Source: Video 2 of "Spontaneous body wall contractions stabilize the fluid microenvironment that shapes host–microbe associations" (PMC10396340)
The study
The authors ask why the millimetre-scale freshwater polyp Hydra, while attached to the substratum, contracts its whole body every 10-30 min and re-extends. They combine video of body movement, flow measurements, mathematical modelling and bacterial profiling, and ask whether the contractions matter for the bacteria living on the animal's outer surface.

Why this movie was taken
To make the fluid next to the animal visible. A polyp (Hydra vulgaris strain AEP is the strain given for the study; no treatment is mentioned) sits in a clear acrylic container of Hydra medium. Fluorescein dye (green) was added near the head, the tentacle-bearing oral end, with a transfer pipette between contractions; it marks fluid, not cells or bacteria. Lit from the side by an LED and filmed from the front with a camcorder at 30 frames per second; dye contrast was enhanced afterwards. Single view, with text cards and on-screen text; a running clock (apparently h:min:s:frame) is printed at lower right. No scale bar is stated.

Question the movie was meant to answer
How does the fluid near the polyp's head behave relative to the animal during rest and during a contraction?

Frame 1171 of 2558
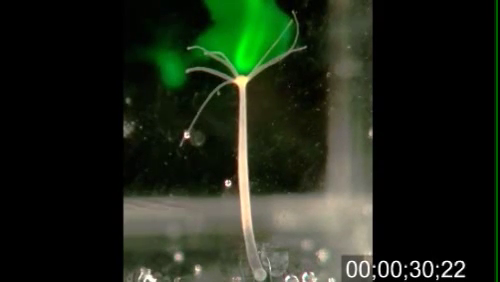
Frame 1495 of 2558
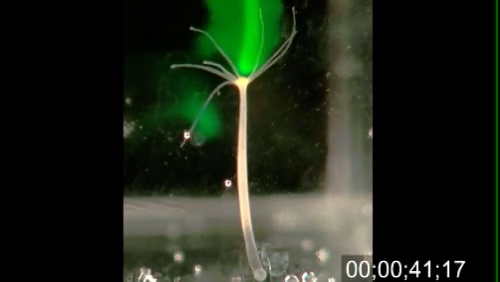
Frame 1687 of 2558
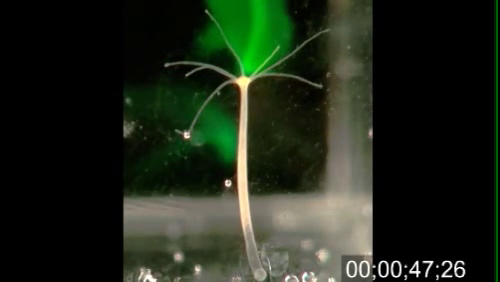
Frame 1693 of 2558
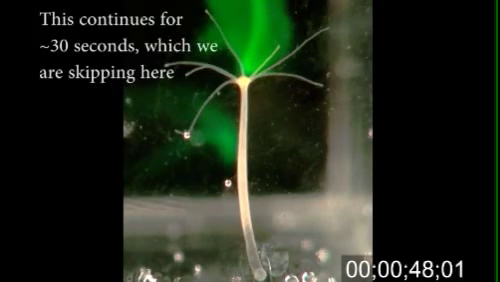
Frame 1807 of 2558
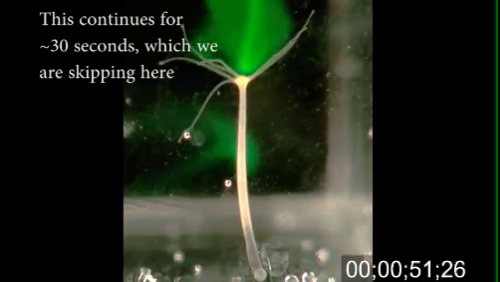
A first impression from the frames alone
Free dye sinks past the animal, yet dye at the crown hardly drains down the column. The detached patch sinks over a large part of the column's length, while a bright dye core stays tapered on the mouth for tens of seconds. No obvious dyed sheath runs down the column. A slightly dense plume landing on a bare head should split and drain along the body. Viscous retention by a ring of thin tentacles acting as a leaky basket could hold it, which would make the crown different from the body wall as a bacterial habitat. Uptake by the mouth, steady resupply balanced by thin unseen drainage, or depth differences are alternatives.

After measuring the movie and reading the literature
Dye stays on Hydra's head while nearby dye drifts
In the single recording made with dye, a resting Hydra keeps a streak of dye on its mouth for about 26 seconds while one separate dye patch drifts down behind its body, but this does not show that the tentacles hold water like a basket, because the patch lies at another depth and half of the tentacle crown clears meanwhile.

The tests that would settle this cannot be run: there is one animal, one dye application, one free patch, no polyp without tentacles, no density-matched dye and no second view. What follows describes that single recording.

A resting Hydra sits under a plume of fluorescein. The first reader saw a detached patch sink past the animal while dye stayed on the mouth, and suggested that the tentacles act as a leaky basket.

The contrast is real in frames 1027-1807. The patch descends at 4.6-5.1 px/s, about 0.11 mm/s using the scale bar of Fig. 2D (scale inferred). The foot of the bright core stays on the head in 13 of 13 sampled frames and follows its small sideways movements, r=0.81. Strips beside the column read 3-4 units before the patch arrives and 54 and 26 as it passes, so they can detect dye. A thin film lost in column glare remains possible.

The comparison is not a fair one. The patch passes behind the column, so it is different water, and it moves right as well as down. The crown is not sealed either: its left half falls from 132 to 42, its right half gains from 25 to 91, and the core fades by 30%. Dye leaked below the left tentacles early. After a 27 s gap in filming, dye lies beside the body; where it came from was not filmed.

The best-supported account is that dye touching the head is held by no-slip at very low Reynolds number, beneath a standing plume, while other water drifts or sinks slowly. That mechanism is inferred. Several measurements do not fit neatly: the plume's right lobe descends at 1.2-2.7 px/s net, its left margin near the crown rises about 1 px/s, and the first left clearing coincides with a tentacle sweep. So flow near the crown is not one uniform drift, and tentacles do move fluid. Low leakiness of tentacle arrays is known in gorgonians, but nothing here isolates it in Hydra.

The paper already reports the retention as an attached boundary layer, from one representative recording, and Fig. 2D shows both core and patch. It does not discuss that the patch sits awkwardly with its statement of no noticeable background flow. That is a caution about this recording, not a new biological result, since the patch could be sinking dye. Neither other movie opened contains dye, so repetition is untested.

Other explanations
1. Tentacle ring as a leaky basket, main cause (about 12%). For: low Re (0.01 by the paper), early dye resting on the left tentacles, slow right lobe. Against: early leak between tentacles; left half clears with tentacles present; core foot sits on the head itself.
2. Steady resupply balanced by thin unseen drainage (about 11%). For: tall plume above, descending right lobe, dye beside the body after the cut. Against: flanks flat at 3-4 units with a working positive control; no obvious movement in the core kymograph. A film under column glare is not excluded.
3. Different density of the two parcels (about 10%; may add to the best explanation). The patch descends at a near-steady 4.6-5.1 px/s, as a slowly settling parcel would. Density cannot be measured here.
4. Dye swallowed by the mouth (about 2%). No green visible in the column, but it is bright, so the test is weak.
5. Display or splice artefact: no repeated frames or cuts inside frames 1027-1690. Contrast enhancement limits intensities, not positions.

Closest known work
Nearest: PMC10396340 (opened, source). Same recording; reports dye held at the head at rest and shed on contraction. Left over: the free patch, one-sided clearing of the crown, and the early leak, all from one animal and not a new principle.
PMC10038146 (opened, passages): gorgonian branches and polyp tentacles act as leaky rakes or solid plates depending on Reynolds number and gap-to-diameter ratio, with less leakage at low Re. Same principle as the proposed basket; differs in being a model of marine colonies in imposed flow (tentacle Re about 0.25-6).
PMC9856110 (opened, passages): light-sheet particle tracking around Hydra and response to imposed flow; nothing on crown dye retention in the passages found.
PMC12377810 (search opening only): incoming flow to pulsating corals; active pulsation.

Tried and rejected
Camera drift (0 px). Repeated frames or cuts in the window (none up to frame 1690; text overlay appears at 1691). Ambient specks as flow tracers: they stayed fixed, so no flow measure. Total green as dye mass: rejected, the plume leaves the frame and the display is enhanced. Edge value 497 in a check is the frame's green border; redone in a check. Automatic head finding failed in several frames after 1900, so only frame 1901 is used there, checked by eye. My earlier statement that the plume does not sink was too broad: its right lobe does descend. My earlier statement that the patch slows clearly was weakened: the threshold-free track slows only from 5.1 to 4.6 px/s. Searches on dye density and on hydroid or anemone crown residence time gave nothing relevant.

